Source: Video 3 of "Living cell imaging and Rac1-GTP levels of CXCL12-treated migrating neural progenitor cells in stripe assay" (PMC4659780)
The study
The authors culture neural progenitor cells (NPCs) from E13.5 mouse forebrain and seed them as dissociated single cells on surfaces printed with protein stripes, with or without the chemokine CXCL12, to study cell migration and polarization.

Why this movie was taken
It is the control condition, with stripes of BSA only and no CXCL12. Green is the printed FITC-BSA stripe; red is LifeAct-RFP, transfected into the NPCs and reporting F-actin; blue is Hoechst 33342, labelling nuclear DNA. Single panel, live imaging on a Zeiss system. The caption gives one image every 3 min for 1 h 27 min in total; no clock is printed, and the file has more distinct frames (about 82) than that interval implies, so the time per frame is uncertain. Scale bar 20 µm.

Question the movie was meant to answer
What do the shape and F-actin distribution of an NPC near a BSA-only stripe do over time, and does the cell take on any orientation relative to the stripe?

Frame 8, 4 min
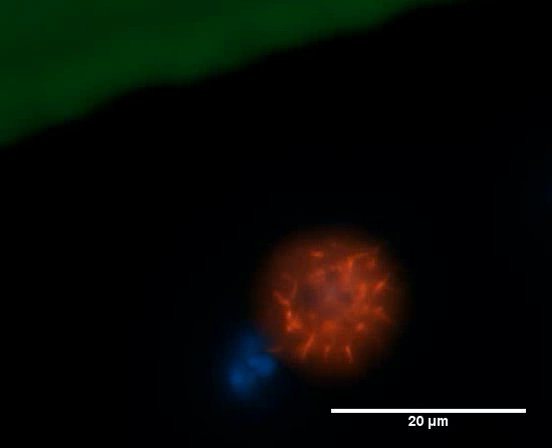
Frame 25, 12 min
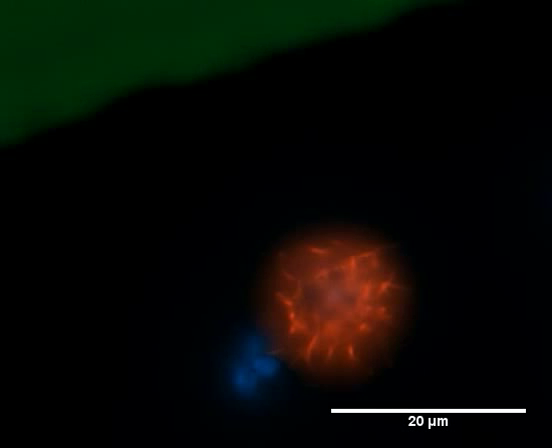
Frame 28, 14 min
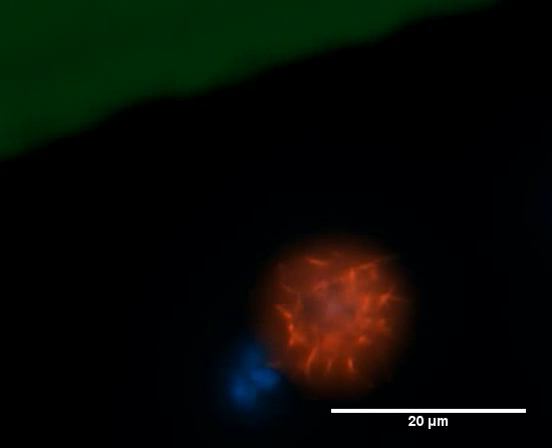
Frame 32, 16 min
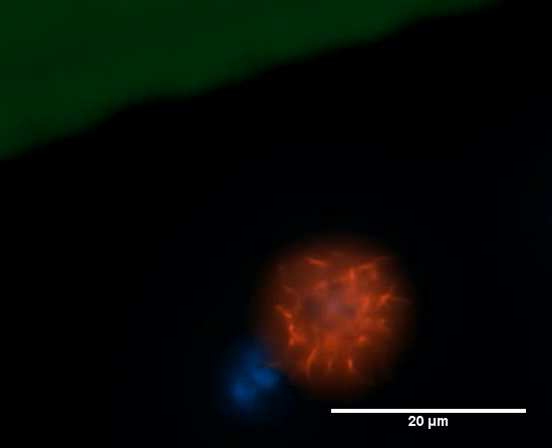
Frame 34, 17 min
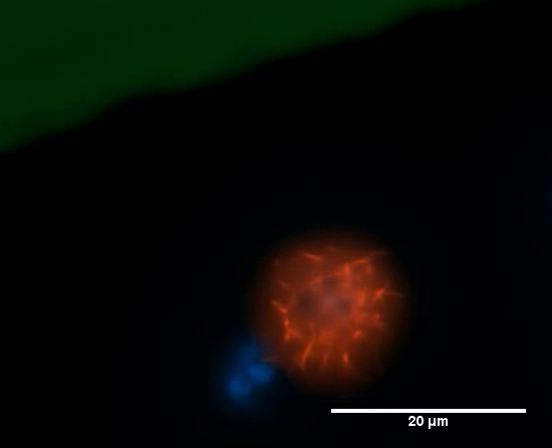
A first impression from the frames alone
F-actin becomes almost static after the first few exposures, so the control cell may not be able to polarize. Seen: bundles rearrange in one early step and change slightly until about 14 min, then keep their pattern to 34 min; after the focal change the cortical ring and its main puncta are stable for tens of minutes. Known: filopodia and ruffles in active cells usually change within minutes. Inference: the stillness could be a healthy, adhesion-anchored or cross-linked cortex, but it could also be an actin network arrested by light damage, energy depletion or excess LifeAct. Together with the later FITC-channel rise, the absence of orientation to BSA may then reflect a cell that cannot respond rather than one receiving no cue.

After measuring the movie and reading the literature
One control cell's actin skeleton is nearly motionless
In the paper's only film of a control cell without attractant, the actin skeleton rearranges once in the first few minutes and then hardly changes within each stretch of constant focus, and nothing in the data tells whether this cell was resting or unable to respond.

The first reader's observation holds for the one BSA control cell that the paper films (1 of 1). Why the cell is still, and whether it could have polarised, are untested: there is no photobleaching, viability assay, CXCL12 challenge, dose series or second control cell.

The cell is round, about 15 µm across. It is seen near its base, with short radiating actin bundles, and later near its middle, with a cortical ring. The file is about 28 exposures held for six frames each, matching the stated 3 min.

After drift removal, 24 of 27 steps correlate at 0.96 or more; the CXCL12 cell manages 3 of 27. The exceptions are the first step (0.77), which blur cannot produce, and two focal changes, of which the second is less certain. Over 15 min the basal pattern climbs from 0.74 to 0.97, and the ring holds 0.96 over 30 min, against a ceiling of 0.985-0.999. These are three windows of about 30, 30 and 15 min, not one continuous record. The stillness is also not total: the edge creeps outward about 0.25 µm over frames 13-45 before settling below 0.1 µm.

The measure sees motion. The CXCL12 cell scores 0.19-0.40 over 15 min in its first 35-40 min, and low even when blurred. It slows later but keeps spreading.

The simplest account is an unstimulated, anchored, rounded cell without protrusive drive; CXCL12 stripes raise Rac1-GTP in this assay. Arrest by light, excess LifeAct or poor health together are about as likely. LifeAct-rich cells can become quasi-static. Light freezes endothelial fenestrations within minutes, though the actin dye signal there was unaffected. Against a general imaging effect, the CXCL12 cell stayed lively and the red signal did not fade over the ring level. The FITC-channel rise begins around 50 min, well after the stillness; Hoechst photoconversion can explain it in the neighbouring blue body.

The paper says this cell stayed unpolarised and 'formed only filopodia', and Fig. 3 prints its first four exposures. It does not mention the later stillness. Figs 1 and 2 do not bear on it, and the companion paper was unavailable.

What remains is a measured limit of one control, of a known kind. One unchallenged cell is weak evidence that BSA gives no cue. CXCL12 added at the end of such a film would separate a quiet cell from a disabled one.

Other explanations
1. LIGHT-INDUCED ARREST, about 20%. For: change is concentrated in the first step and decays over the next few; near-UV with Hoechst is a known risk; light arrests fenestration movement within minutes in endothelial cells (PMC12781066); FITC-channel signal rises later; the CXCL12 cell also slows after ~45 min. Against: that cell is active through as many nominal exposures; no red bleaching over the ring level; no blebbing or shrinkage. Doses are not reported. In PMC12781066 the actin-dye cytoskeleton was unchanged by illumination, which weakens the analogy.

2. SICK, DYING OR POORLY ATTACHED CELL, about 15%. For: round; touches a lobed Hoechst-bright body, probably debris or a dead cell. Against: nucleus not condensed, outline intact. No viability test.

3. EXCESS LIFEACT, about 12%. For: high expressers become quasi-static with smaller frame-to-frame F-actin change (PMC6397297). Against: the CXCL12 cell carries the same probe and moves. Expression level cannot be read from display intensity.

4. DUPLICATED OR SPLICED IMAGES, under 3%. Against: stage drift and small changes between exposures.

5. SOFT FOCUS HIDING MOTION, under 5%. Against: blurred CXCL12 control still decorrelates; bundles are sharp at the basal level.

FITC-CHANNEL RISE AS PROOF OF DAMAGE is weak. Blue-body G/B stays at the display value 0.46 to frame 93, then reaches 0.81 by 136 and 0.96 by 173; cell G/R goes 0.33 to 0.45 by 136, falls to 0.34 at the next focal level, then rises to 0.43. The stillness precedes it by over half an hour. Hoechst photoconversion can explain the body (PMC6392149); the cell's rise may be that or autofluorescence. It still means that light exposure may have accumulated.

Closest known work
NEAREST OPENED: PMC6397297. LifeAct dose reduces frame-to-frame F-actin change and makes high expressers quasi-static. Same: a still actin network in LifeAct cells. Differs: mesenchymal stem cells, stress fibres, graded expression. What is left as new: only the measurement that this one BSA control NPC is near-static within each focal window.

PMC12781066 (opened): illumination arrests endothelial fenestrations, prevented by N-acetylcysteine. Differs: membrane dyes, fenestrations; actin-dye cytoskeleton unchanged.

PMC5690639 (opened): LifeAct constructs alter hippocampal neuron growth; no stillness measure seen in the passages read.

PMC6392149 (opened): Hoechst 33342 photoconverts to green; bears only on the FITC-channel rise.

PMC11468280 (opened): Hoechst imaging harmless at low dose and 4x; effects at high resolution not excluded.

PMC12738901 PhotoFiTT (abstract only): wavelength- and dose-dependent light stress.

PMC4830438, companion: not available.

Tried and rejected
The first two correlations of the main movie included the scale bar; only checks are used. Tested and rejected: insensitivity of the measure (CXCL12 movie, blurred copy, rotations), encoder repeats, duplicated exposures, and blur as the cause of the first step. Rejected as too wide: 'motionless for over an hour', because the pattern cannot be followed across refocusing and the edge still creeps for ~20 min. Red bleaching is excluded only for the ring level. The late rise of r in mmc3 is partly its bright spot (clipping lowers 15-min r to 0.57-0.68). The 136/142 drop is probably but not certainly refocusing.

